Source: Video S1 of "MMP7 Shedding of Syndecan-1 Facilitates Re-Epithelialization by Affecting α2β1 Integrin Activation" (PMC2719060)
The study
The authors injure airway epithelium, in culture and in mice, and test what the secreted protease MMP7 (matrilysin), the surface proteoglycan syndecan-1 and collagen-binding integrins do in its repair. The cultures are air-liquid interface (ALI) cultures of mouse airway epithelial cells, which differentiate into a mucociliary epithelium.

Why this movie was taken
To compare, live, wounded ALI cultures from wild-type and MMP7-null (Mmp7−/−) mice, both on a C57BL/6 background. Images are transmitted light (DIC, 20x/0.75 objective), with no fluorescent marker, taken every 6 min over 24 h. The caption names both genotypes, but the two frames supplied each show one unlabelled field; whether the genotypes follow one another in the file, and in which order, is unsure. About 230 of the 690 frames are distinct. No clock is printed. The scale bar reads 40, with no unit printed (probably µm).

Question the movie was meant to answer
How do the epithelial cells behave after wounding, and does this differ between wild-type and Mmp7−/− cultures?

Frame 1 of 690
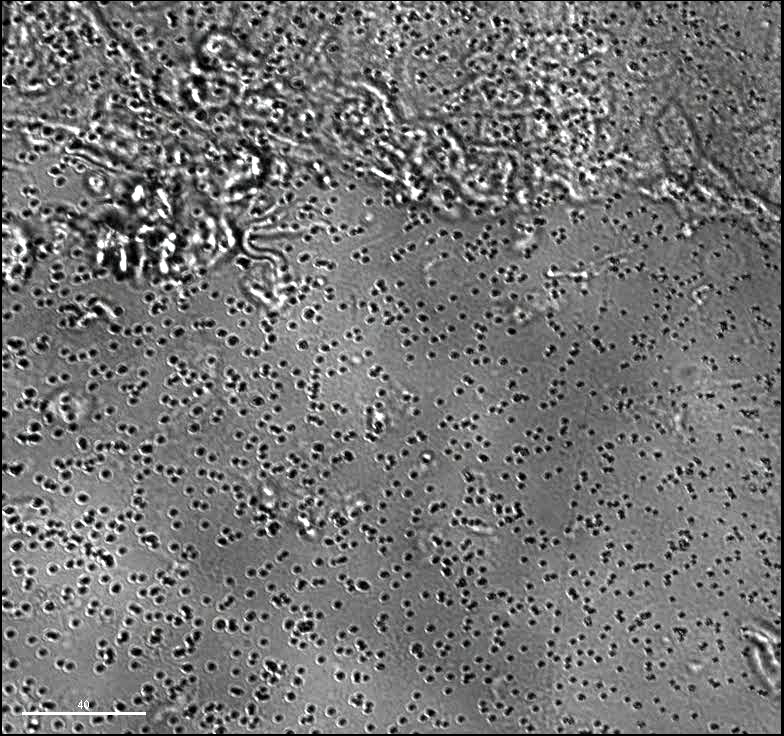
Airway epithelium is a sheet of ciliated, secretory and basal cells, joined by junctions and held to matrix by integrins. In an ALI culture it grows on a porous support, fed from below and exposed to air above. When the sheet is torn, cells at the margin normally flatten, extend lamellipodia and crawl over the exposed matrix, pulling their neighbours along. To advance, they must keep making and releasing adhesions. In injured airway epithelium, MMP7 is induced and sheds the syndecan-1 ectodomain, which is thought to weaken α2β1 integrin's grip on collagen and so favour migration. Removing MMP7 therefore asks whether cells that cannot shed syndecan-1 this way close wounds more slowly.

Here the wound appears fresh. The epithelium ends in a ragged margin, and beyond it the support is bare except for scattered remnants; the uniform dark dots, also visible through the cell layer, are most likely membrane pores, not cells. Along part of the margin, the tissue is heaped into thick, refractile folds, probably torn sheet and damaged cells crumpled back by the scrape. No broad, flat lamellipodia are evident, so the edge cells have probably not begun to spread, although thin ones could be missed against the pores. Nothing in this frame reveals the genotype.

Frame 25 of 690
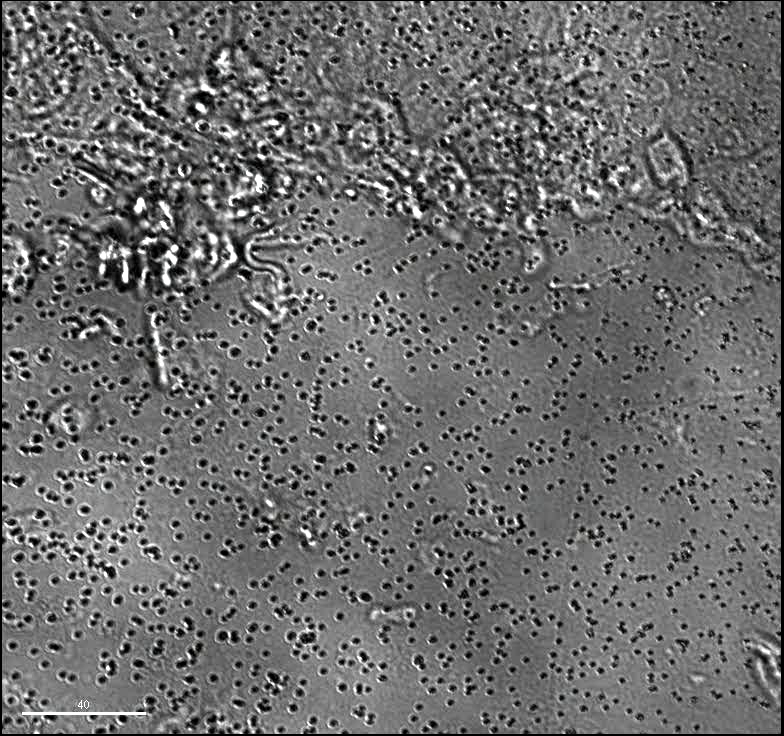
The living epithelium behind the wound is beginning to reorganise, but only locally. Near the middle of the margin, one small, blunt process has lengthened onto the bare support, appearing early and then growing little. It could be an exploratory protrusion driven by actin or a bleb from a damaged cell; its rounded tip leaves this open. Farther along, toward the side away from the folds, the edge has shifted a few micrometres into the wound, and a cell just behind it has shortened into a compact, bright-rimmed outline, as if drawing in its contacts. Cells behind the folds also changed shape, probably as the torn sheet's tension redistributed.

The crumpled folds stayed put, which fits the earlier idea that they are damaged tissue. The straight rod now beside them appeared too abruptly to be a clear cell protrusion and is probably debris. If each distinct image is 6 min, under an hour has passed, so most edge cells are probably still preparing to migrate. A lag this short says nothing about MMP7.

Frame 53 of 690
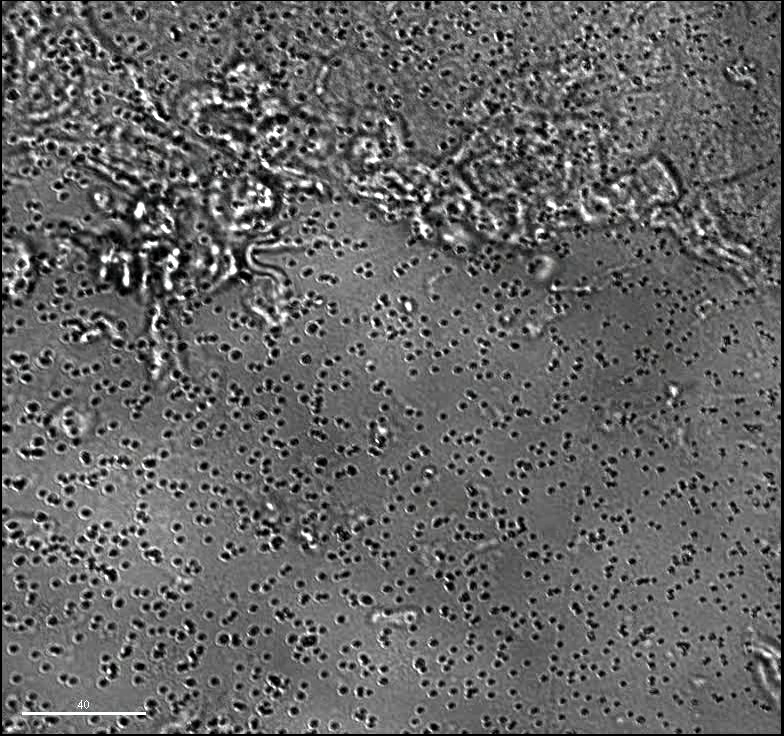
The living epithelium has begun to move as a joined sheet, though slowly and unevenly. In the middle of the margin, cells have pushed forward several micrometres, filling a notch and turning the ragged edge into a more continuous, convex front. The compact, bright-rimmed cell farther along has moved a similar distance and now abuts the margin, while a cell beside the folds has rounded into a distinct outline and edged toward the wound. Rear cells moving with the edge suggests that junctions are transmitting pull from leading cells, although contraction of the torn sheet could gather them in the same way. Thin lamellipodia still cannot be seen.

The blunt process has lost its broad connection and become a round body just ahead of the edge, which favours a bleb or dying cell over a crawling protrusion. The folds remain fixed. At roughly 6 min per distinct image, this interval spans about an hour, and without the other genotype this slow start cannot be tied to MMP7.

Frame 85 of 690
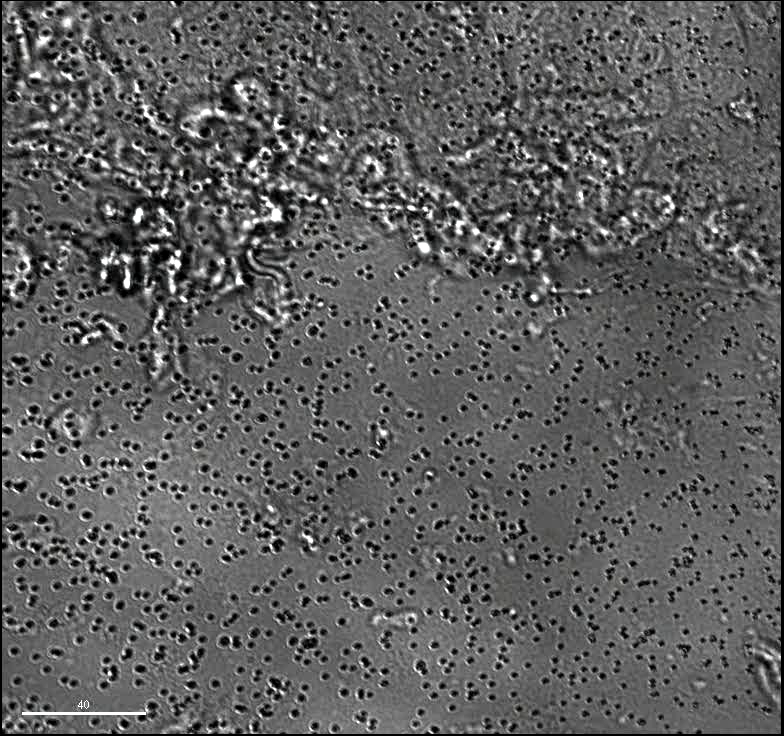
The epithelium keeps advancing as a connected sheet, and its margin is being remodelled as it goes. In the middle, edge cells gained roughly another 5 µm across the pores. The round body just ahead was displaced farther into the wound, then shrank to a bright granule beside the front, which fits a bleb or dying cell being pushed along, perhaps by a thin lamella too faint to see.

The compact cell toward the far side lost its angular outline, rounded up and moved several micrometres toward the wound. The straight borders behind the central front also blurred and shifted forward. Such changes suggest cells are exchanging contacts and redistributing tension while staying joined; forward pulling now seems likelier than simple contraction of the torn sheet, which should draw the margin back.

The crumpled folds stay anchored, so repair proceeds mainly beside them. About an hour has passed at 6 min per distinct image. Slow adhesion turnover could limit this pace, but so could an early start-up phase.

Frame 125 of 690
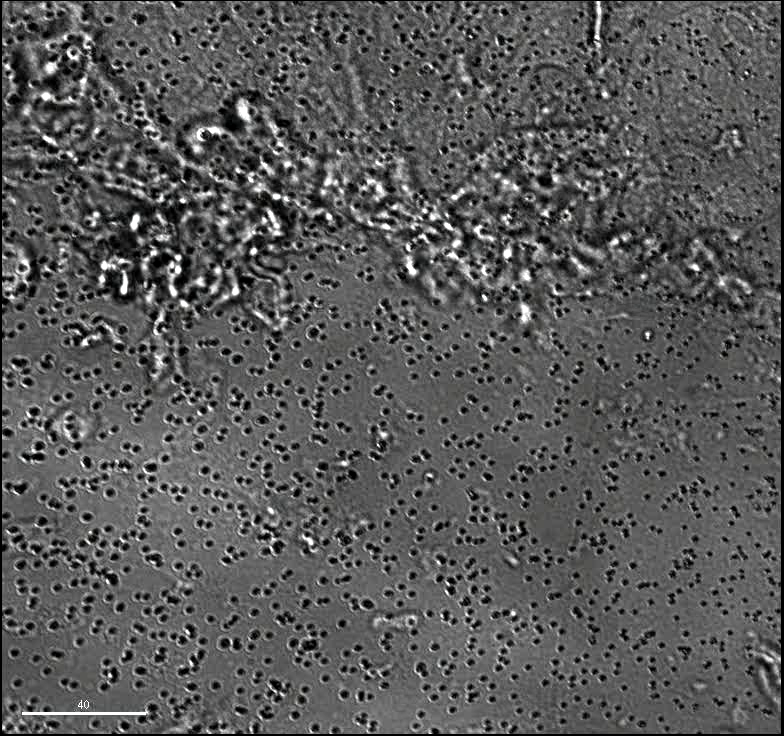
The leading cells now seem to be crawling rather than merely being gathered by tension. On the flank of the central front nearest the folds, faint material first reached over the bare pores, then thicker, granular cytoplasm moved into the same ground. That order fits a lamella attaching ahead and the cell body being hauled after it, and is the first plausible sign here of lamellipodial advance. This part of the margin gained about 10 µm, mostly late in the interval (roughly 80 min at 6 min per distinct image).

The rounded cell on the far side moved toward the wound and lost its outline among its neighbours, probably by flattening. Behind the front, long curved borders became clearer, consistent with followers being stretched by pull through junctions, though a small focus change could add to this.

The folds still barely move, and the notch beside them persists, so they may be anchoring adjacent cells. The front is releasing old adhesions well enough to advance; MMP7's part remains untested without the other genotype.

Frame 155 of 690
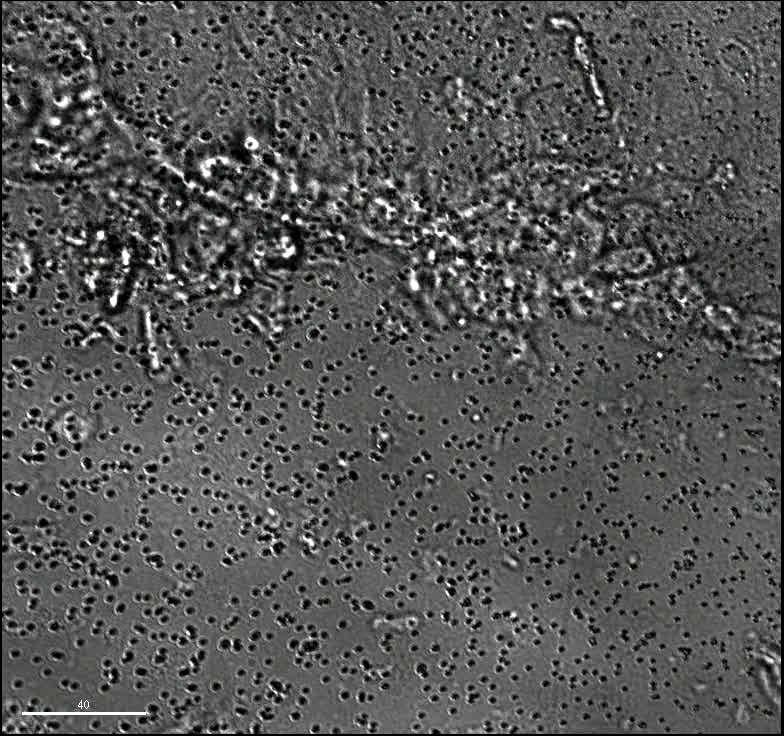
The sheet is now advancing along a wider stretch, with followers keeping pace. The central front gained about 8 µm and its far flank roughly 10 µm in an hour (at 6 min per distinct image). Structures several cells behind moved a similar distance, arguing against thinning of only the front row and supporting force transmission across junctions. On the far flank, a sharp seam beside an oval outline suggests cells sliding or being stretched as they move. Granules just ahead were displaced forward before the thick margin reached them, consistent with a thin lamella beneath or behind them. The rod over the rear tissue moved over 20 µm, outpacing the cells, so it is probably loose debris.

The folds are less inert than I said: their rear border shifted toward the wound while the outer remnants stayed put, and a frayed strand abruptly narrowed into a rod. Living tissue is probably pressing into crumpled material that still holds, leaving the notch open. Genotype remains unknown.

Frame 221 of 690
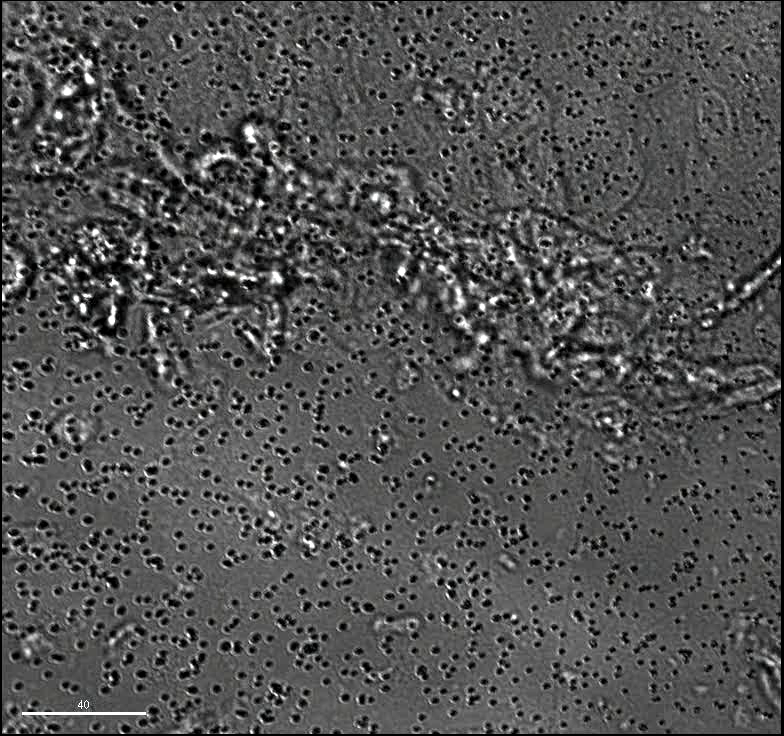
The far half of the sheet is now in sustained collective crawling, while cells beside the folds lag, so the front is tilting. At the far flank the thick margin gained about 20 µm in roughly 2.2 h (6 min per distinct image), close to the earlier pace, and thin granular material now lies 10–20 µm beyond it, probably a lamella carrying or pushing debris. Steady speed suggests front cells are recycling adhesions and that the start-up lag is over.

The seam several rows back moved forward about as far while sliding toward the folds; its oval neighbour was reshaped. Followers therefore keep pace and also shift sideways, as expected if cells are free on one side and held on the other. Near the folds, the margin gained little, though one dense body shifted about 10 µm toward the wound, so the tether is yielding slowly.

The rod travelled some 80 µm, mostly toward the wound and outward onto the far flank, several times farther than the cells, confirming loose material. Genotype still cannot be inferred.

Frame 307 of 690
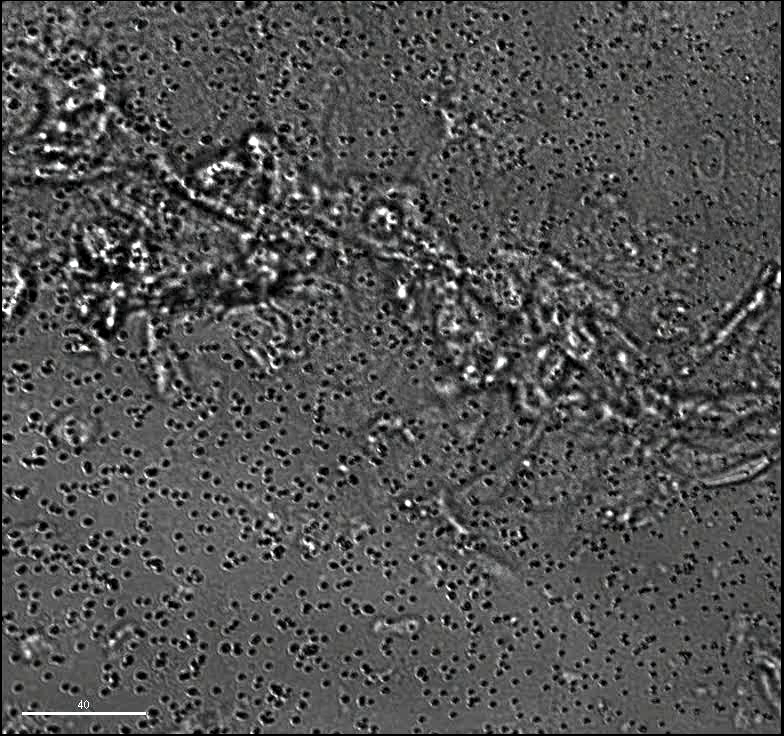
Front cells are now spreading as a broad, thin sheet, the clearest evidence so far of lamella-driven crawling. Finely textured tissue crossed by faint curved lines, either ruffles or borders between flattened cells, reaches some 50 µm beyond the thick central margin. In the centre it spread fairly steadily, at roughly 15–18 µm per hour, pushing granules ahead. So even a pace suggests that leading cells keep making new adhesions as fast as they extend, rather than pausing for their bodies to catch up.

Over the whole interval (about 3 h at 6 min per distinct image), thick tissue and an oval cell outline far behind moved only about 10–15 µm. The sheet is therefore thinning and stretching at its front, so followers no longer keep full pace, and the thick margin no longer marks the wound edge. The central front has also overtaken the far flank, which gained only about half as much, so the leading edge is now a wedge that trails off toward the folds.

A long, straight seam now joins the folds to the advancing tissue, probably drawn taut between anchored and moving cells. Thin material may be entering the notch. The genotype remains unknown.

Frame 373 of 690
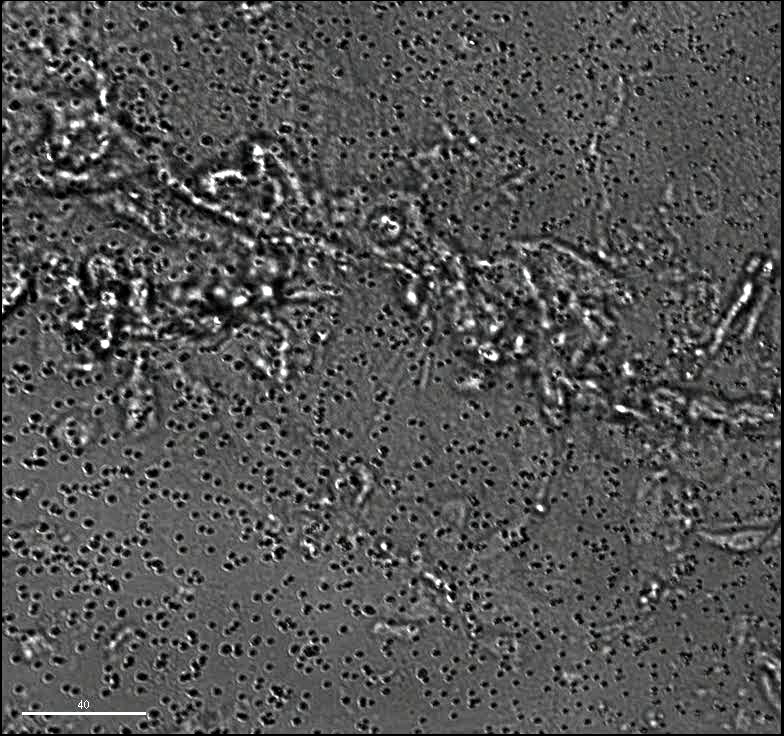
The leading sheet keeps crawling, while the thick tissue behind it has stalled. Over about 2.2 h (6 min per distinct image) the thin edge gained roughly 20 µm at its central tip and 30–35 µm on the far flank, so the flank is catching up. Granules carried or pushed by it moved roughly 20 µm, a lens-shaped outline on the far flank moved about as far, and a granular pair nearer the folds shifted both forward and toward the notch. Late in the interval thin tissue also emerged 10–20 µm beyond the folds, so the folds delay the sheet without stopping it, probably because cells pass beneath or between the clumps. Adhesion turnover in the front cells is evidently still productive.

By contrast, a round outline in the thick tissue did not measurably move, and strands on the far flank gathered into a narrow, straight band that stayed put, probably a fold pulled taut. The front must therefore be advancing by flattening and stretching, or cells are slipping beneath the thick layer, which this view cannot separate.

The folds loosened into separate clumps, and a rounded outline appeared late among cells behind them, suggesting gradual yielding. The genotype remains unknown.

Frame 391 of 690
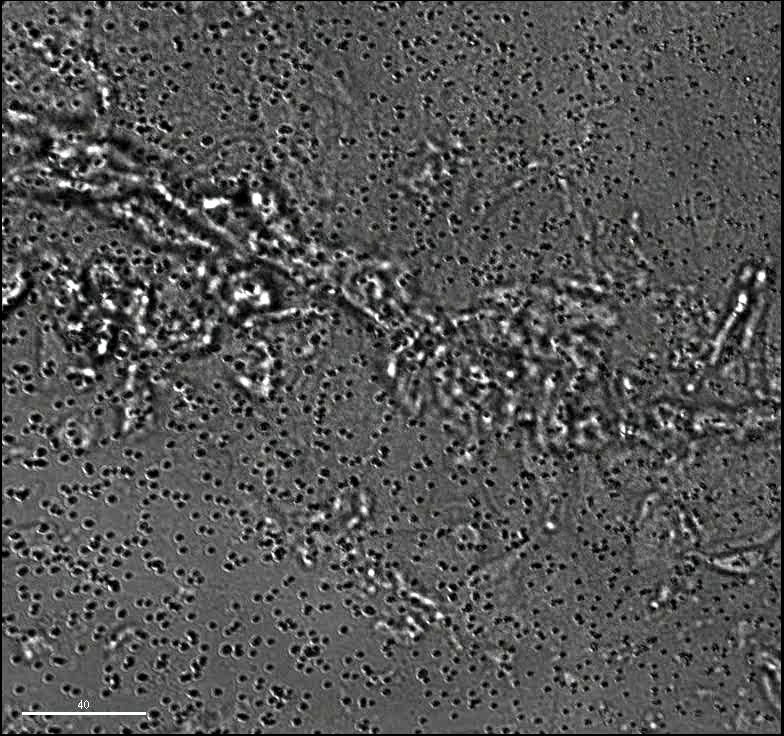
The thick tissue has broken its stall and lurched toward the wound, probably because one of its attachments gave way. In roughly 35 min (at 6 min per distinct image), its rear border and the rounded cell outline within it travelled 15–20 µm, mostly after a slow first third. The thin front advanced only about 5–10 µm, near its earlier pace, so front cells alone did not set this burst. Stored tension pulling partly detached tissue forward, or contraction within it, would fit better.

The rear moved farther than the front, compacting the tissue into a narrower ridge. Beside the folds, a rounded outline collapsed into parallel creases as moving tissue pressed against clumps that still hold, and the seam shifted with it. Flat, pore-revealing tissue now lies on both sides, with faint arcs behind. The thick tissue, which I treated as ordinary followers, may therefore partly be a loose layer riding over thinner crawling cells. MMP7 need not explain such an abrupt release, and the genotype remains unknown.

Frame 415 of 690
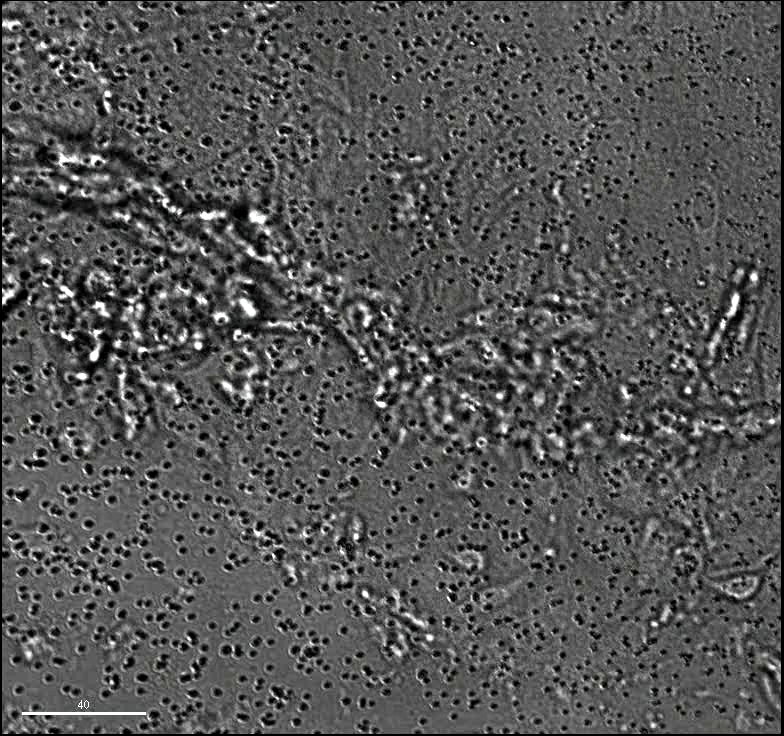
The burst of movement in the thick tissue has subsided, and front, middle and rear now move at similar speeds. Over roughly 50 min (at 6 min per distinct image), the rounded outline in the ridge beside the folds moved about 9 µm, obliquely toward the wound and the folds. The thin sheet's edge has nearly reached the limit of the view at its centre and far flank, leaving bare support mainly beyond the folds. Granules riding on the sheet, some now about 30 µm behind its edge, advanced about 8 µm, near their earlier pace, while a granular patch well behind the ridge moved about 10 µm on a similar oblique path. The ridge's wound-facing edge gained only a few micrometres. Once the stored tension was spent, steady crawling probably took over again.

The tight parallel creases gave way to rounded outlines as the compressed tissue relaxed. Faint concentric arcs just behind the ridge could be wrinkles or ruffles in thin cells there. On the far flank, the lens-shaped cell advanced about 8 µm and became more compact, perhaps by releasing its trailing attachment. Clumps at the folds still lag, shifting only a few micrometres. The genotype remains unknown.

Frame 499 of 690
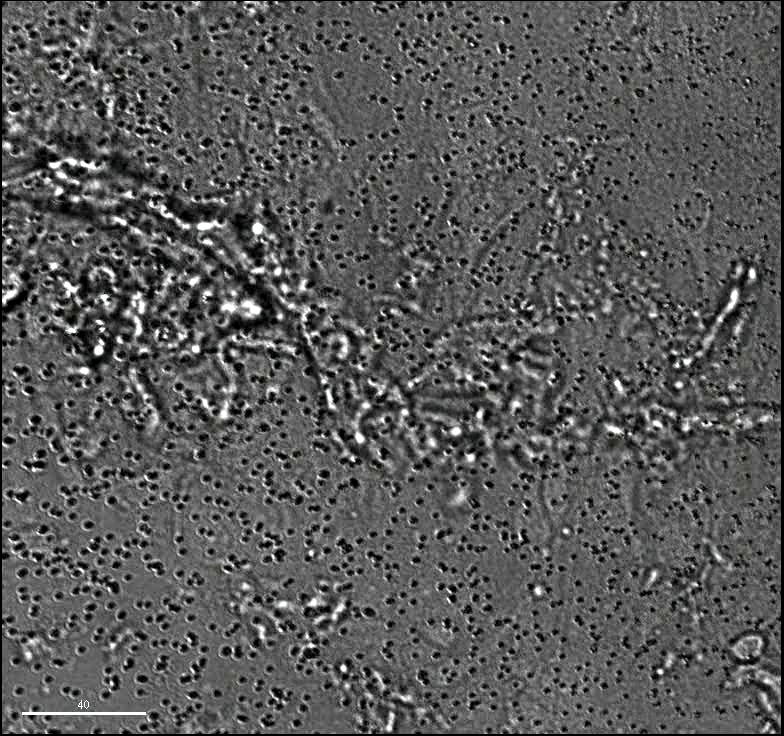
The thin epithelium keeps crawling, and its motion is now clearly uncoupled from the thick tissue. Over about 2.8 h (at 6 min per distinct image), its edge gained roughly 25–45 µm beyond the folds. At the centre and far flank it passed out of view, so the cells seen there are now followers; granules riding on them moved about 10–20 µm into the wound. The rounded outline in the ridge shifted only about 12 µm, again obliquely toward the folds, and the straight band on the far flank hardly moved. This favours thin cells crawling beneath a loose, partly tethered layer, so the joint movement I described last time was temporary. A granular patch well behind the ridge also moved about 20 µm, but it could be surface material rather than part of the crawling sheet.

The ridge has become less densely granular and has drawn into creases that converge toward the folds, as expected under uneven pull. The seam there swung, and a straight strand bent into an arch, so tension probably shifted or slackened locally while the main folds held. The lens-shaped cell advanced about 20 µm and rounded up, perhaps after releasing its pointed ends. Adhesions in the thin sheet are evidently still turning over; the genotype remains unknown.

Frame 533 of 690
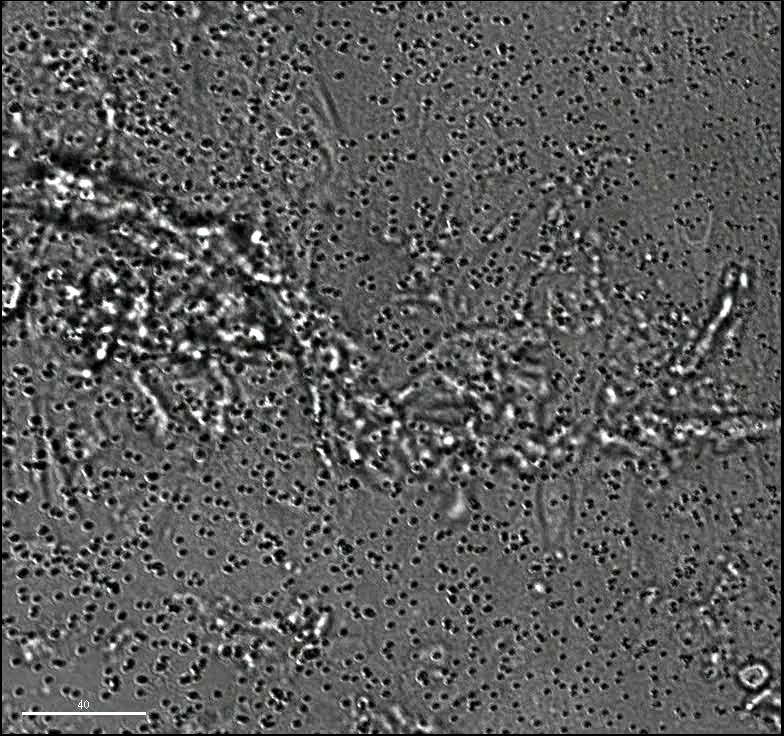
Part of the crumpled, anchored tissue has given way, while the thin cells beneath and ahead of it keep crawling. Over a little more than an hour (at 6 min per distinct image), the dense clump inside the folds held still for most of the interval, then jumped about 8 µm toward the wound. The arched strand beside it lost its shape at the same time. Such a step fits a local attachment failing under stored tension better than crawling. The outer folds stayed put, and the seam swung further toward them, so the tether is only partly released.

The thin edge beyond the folds gained roughly 10–20 µm, and the lens-shaped cell about 9 µm; both were already moving before the jump, so the sheet did not depend on this release. Followers move unevenly: one granule on the central sheet advanced about 7 µm, while another ahead of it stayed put. Fine paired lines, pointing into the wound, appeared ahead of the folds before the jump and persisted. They are probably borders or ruffles of stretched, flat cells, as expected if thin epithelium has passed the folds. The genotype remains unknown.

